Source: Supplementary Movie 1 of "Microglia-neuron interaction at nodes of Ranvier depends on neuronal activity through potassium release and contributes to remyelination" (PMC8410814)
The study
The authors image microglia and nodes of Ranvier (short unmyelinated gaps along myelinated axons) in mouse and human tissue and in cultured cerebellar slices. They test what neuronal activity, potassium channels and demyelination do to microglia at these sites.

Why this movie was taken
It is an in vivo example from a sham animal, whose spinal cord was injected with saline (NaCl) 11 days earlier, a comparison for lesions made with lysophosphatidylcholine. The mouse is CX3CR1-GFP/Thy1-Nfasc186mCherry: microglia are green (GFP) and nodes of Ranvier are red (Nfasc186mCherry). The dorsal spinal cord of the anaesthetised mouse was imaged by two-photon microscopy through a glass window, one z-stack every 30 min for 3 h (7 frames), realigned afterwards; breathing can affect image quality. Fields were chosen with a node and a microglial cell touching at the first time point. Single panel; the authors' arrowhead points to the node followed. Scale bar 10 µm.

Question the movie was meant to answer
How do the microglial cell's shape and its position relative to the node behave over time?

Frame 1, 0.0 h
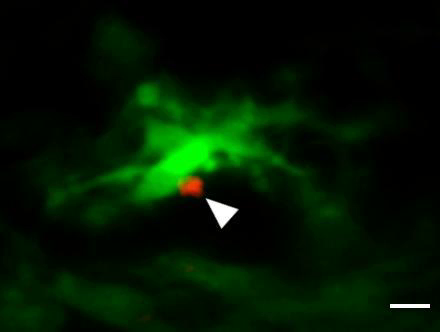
A resident microglial cell is resting against a node of Ranvier in living dorsal spinal cord. Nfasc186-mCherry marks the node, the short myelin-free gap where, as known from other work, neurofascin-186 and ankyrin-G hold sodium channels at high density so that the action potential is regenerated. Firing there also releases potassium, a cue that microglia could sense. The axon and its myelin are unlabelled and probably run through the dark space beside the cell. CX3CR1-GFP fills the microglial cytoplasm, so it reports cell shape rather than activation.

In healthy tissue, microglia usually keep their somata in place while their fine processes extend and retract over minutes. The movie asks whether a contact at a node outlasts that remodelling when myelin has not been experimentally damaged.

At this moment the cell has a compact, elongated soma and several branches reaching tens of micrometres to either side, a ramified form that fits a surveying cell, although saline injection is itself a mild injury. The node abuts the soma or the thick base of a process, not a thin distant tip, and their signals overlap slightly at the edge. At this resolution that shows close apposition, but cannot prove membrane contact. Because the field was chosen for this pairing, its persistence is what matters.

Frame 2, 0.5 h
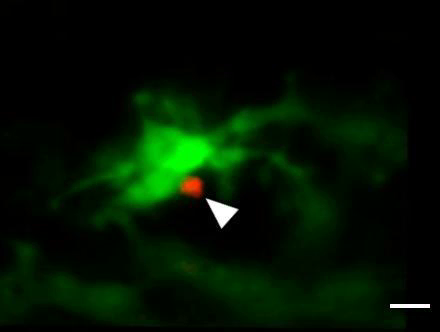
The microglial cell keeps its hold beside the node while it remodels the rest of its arbor. The brightest part of the soma stays within about half a micrometre of its earlier position relative to the node, and the node still abuts the same flank of the cell, so the apposition has outlasted a period in which fine processes can usually extend and retract several times. The slight signal overlap at their border is a little narrower, but no clear gap opens.

The cytoplasm shifts rather than spreads. The process base beside the node is brighter and wider, about 10 µm across at one point where it was about 6 µm, whereas the cell's visible footprint as a whole is about a fifth smaller. Away from the node, the bulbous tip on the far side of the soma has dimmed and shrunk, the small loop beside the soma has gone, and a short, blunt process now projects there, with a faint branch descending past the node. Actin-driven extension and retraction probably underlies these changes, although a small focus shift from breathing could contribute. Long branches remain, so the cell still looks ramified. One interval cannot distinguish active adhesion at the node from a soma that is simply stationary.

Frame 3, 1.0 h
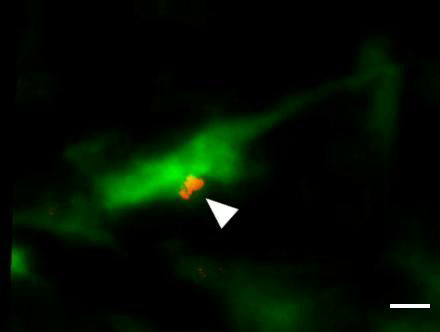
The microglial cell keeps its contact with the node while the rest of its outline is reorganised, so the apposition does not depend on one fixed cell shape. Its cell body now looks like an elongated band. The broad cytoplasm and short projections above it are gone, and the several branches on one side have given way to a single tapering process, roughly 35 µm long, ending in a forked tip. Actin-driven retraction and extension could do this in 30 min. However, GFP is dimmer and neighbouring cells have also changed, so part of the difference is probably a shift in imaging depth.

The node still abuts the same flank, and Nfasc186-mCherry overlaps GFP more at their border. This fits continued close apposition, but not proven tighter adhesion. The node's ragged, lobed outline is more likely breathing motion than splitting, because a mature node's neurofascin-186 clusters are normally stable over hours.

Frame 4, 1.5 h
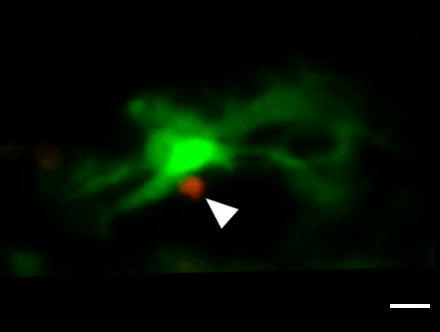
The microglial cell is still settled against the node at 1.5 h, and it again shows the ramified form of a surveying cell. GFP is concentrated in a compact soma, with two branches on one side, a broader, looping arbor on the other, and on the far side from the node a blunt, round-tipped process within a few micrometres of where the bulbous tip stood at 0.0 and 0.5 h. Spinal microglial processes in slices move at about 1 µm per minute (PMC2857828), so regrowth in 30 min is possible. However, the arbor now resembles its state at 0.5 h far more than the state at 1.0 h, which suggests that much of it came back into the imaged depth. The band-like shape at 1.0 h was therefore probably more a matter of depth and motion than of true retraction.

The node is one rounded Nfasc186-mCherry spot, but dimmer and softer-edged than at any earlier time. This fits a node that never split, although blur could also hide lobes. It sits in the angle between the soma and a process base that is now thin. Overlap with GFP has almost gone, yet GFP still falls off directly into the node's edge with no dark gap, so the apposition persists while the degree of overlap is a poor measure of adhesion.

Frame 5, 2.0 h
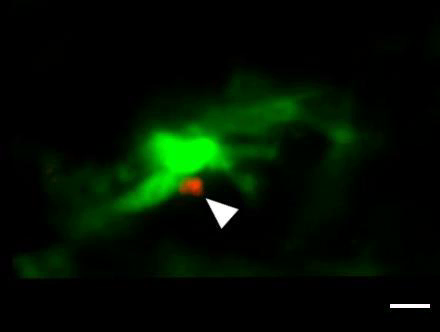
The microglial cell keeps its place at the node for a fourth interval while its processes rearrange. Nfasc186-mCherry still sits in the angle between the soma and the base of the same process. That process now looks thicker and brighter, much as it did at 0.5 h, while its neighbour has faded to patches.

On the far side from the node, the blunt process is no longer visible and the bright soma is broader there, as if the process had been drawn back into the cell body. Because similar projections have come and gone between frames, movement out of the imaged depth is also possible. The looping arbor has opened into separate branches, the thickest of which divides near its end, and a short, round-tipped process now descends from the soma near the node without reaching it. Unlike at 1.0 h, the soma has not dimmed, so real remodelling probably contributes more here.

The node's spot is about a third smaller than at any earlier time and slightly lobed, though its peak brightness has recovered. Nodal neurofascin-186 is lost only over weeks to months even when its synthesis is stopped (PMC6021167), so motion or focus is a better explanation than nodal damage.

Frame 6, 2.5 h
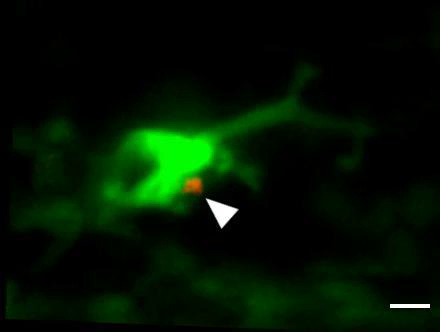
The microglial cell holds its place at the node through a fifth interval, and the cytoplasm beside the node has broadened. The thick process base is brighter and wider, with a faint extension reaching just below the node, so the cell now borders it on more than one side. Nfasc186-mCherry overlaps GFP across much of the spot again, which fits close apposition but could also reflect cytoplasm lying above or below the node.

Away from the node, a new arm from the soma curves around an unlabelled space, perhaps an axon or another cell. On the opposite side, the branches have given way to one slender process about 40 µm long, forked near its middle into one prong pointing away from the node and another that hooks back to a small round tip. This fork lies within about 2 µm of where the thickest branch divided at 2.0 h, so it is probably the same branch, thinner or better focused. The forked process at 1.0 h followed a similar path but divided about 25 µm farther from the soma, so that match is less certain. The short process beside the node also persists. Neighbouring GFP has changed too, but the soma edge facing these branches has stayed put, which suggests some real remodelling around a stable contact.

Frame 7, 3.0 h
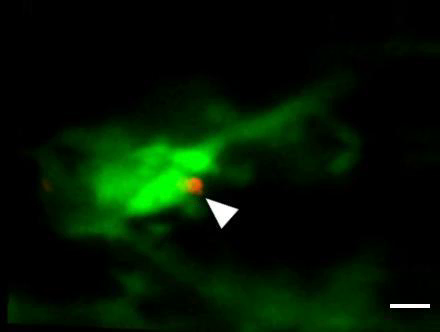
The microglial cell ends the 3 h still against the node, having been beside it at all seven time points, but the bulk of its bright cytoplasm has moved. At 2.5 h most of it lay in the soma; now it lies along the process base, its centre about 6 µm from where it was. The base is a bright band whose end meets the node and overlaps its near edge, and the faint extension below the node remains. Cytoplasm could have flowed into the base, or a tilt in imaging depth could have brought the base into view. Nfasc186-mCherry is a compact round spot, as small as at 2.0 and 2.5 h, so the node looks intact.

The soma's GFP has become patchy, and diffuse signal fills the space that the curved arm enclosed, so that arm was probably not a lasting wrap around an axon or cell. The long process is thicker and blurred. Its hooked prong has kept its round tip within about 2 µm of its place, while the other prong is only a faint haze. A faint mCherry spot, perhaps another node, is seen again beyond the soma, about 37 µm from the followed node, near where one showed at 1.5 h.

The contact therefore seems stable despite remodelling, although brief detachments between stacks would be missed, and a largely stationary cell may contribute as much as adhesion.

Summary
Microglia in healthy tissue survey their surroundings by remodelling fine processes while the soma largely stays put. Nodes of Ranvier regenerate the action potential and, as known from other work, release potassium that microglia can sense. Here one ramified, CX3CR1-GFP-filled microglial cell lay against an Nfasc186-mCherry-marked node in saline-injected spinal cord and was still beside it 3 h later.

At 0.0 h the node abutted the soma or a thick process base. At 1.0 h the cell appeared as a dimmer band with one long, forked process, but its compact soma and branched arbor were back at 1.5 h, nearly as at 0.5 h, so that change was probably mostly imaging depth. The process base beside the node widened by 0.5 h, was thinnest at 1.5 h and broadened again to 3.0 h, when most of the bright cytoplasm lay along it. A branch that divided at 2.0 h was a slender fork at 2.5 h; by 3.0 h one prong kept its hooked, round tip and the other had faded. The node's spot was about a third smaller from 2.0 h on but never clearly split, fitting a stable node imaged through breathing motion and changing focus.

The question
The microglial cell's outline changed at every interval, while its contact with the node did not. The node lay against the same flank at all seven time points, with GFP reaching its edge each time; 0.0, 2.5 and 3.0 h show this best and 1.5 h is the loosest. In the same paper's perilesional example (Supplementary Movie 3), a lost contact shows as a dark gap of about 7 to 9 µm, and nothing like that opens here. The authors' arrowhead stays filled, their sign for contact, throughout.

The movie clearly answers the question about position, at 30 min sampling. The bright cytoplasm's centre stayed about 7 to 8 µm from the node, except at 1.0 h (closer) and 3.0 h (about 9 µm, shifted toward the process base). It answers the one about shape only partly, because depth shifts mix with real remodelling, most obviously at 1.0 h. Realignment may have held the node in place, so the evidence is the cell's position relative to it. Membrane contact, adhesion and brief detachments cannot be judged, and one selected pair cannot show how typical this stability is.

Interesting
The lasting contact involves the soma or a process base rather than a fine tip. This is fairly clear at this resolution. Stability might then come from a stationary soma rather than attraction to the node. Comparing tip and soma contacts, and soma distances to randomly placed points, would test this.

GFP beside the node broadens from 1.5 to 3.0 h, with a faint extension below it at 2.5 and 3.0 h. The cell may be enlarging its contact, perhaps in response to nodal activity. My confidence is low, because the base was already about as wide at 0.5 h as at 2.5 h, so only 3.0 h exceeds the early range, and depth shifts could do the same. Faster, full-volume imaging with a stable reference label, with and without potassium-channel block, would help.

Weak mCherry spots recur elsewhere: one about 20 µm from the node from 0.0 to 1.5 h, within a neighbouring GFP band, and one about 36 µm away beyond the soma at 1.5, 2.0 and 3.0 h, near faint GFP. They may be other nodes, so one microglial cell might contact several. This is uncertain, as the spots are faint and come and go. Fixed tissue stained for Caspr and ankyrin-G, reconstructed in three dimensions, would show how many nodes each cell touches.

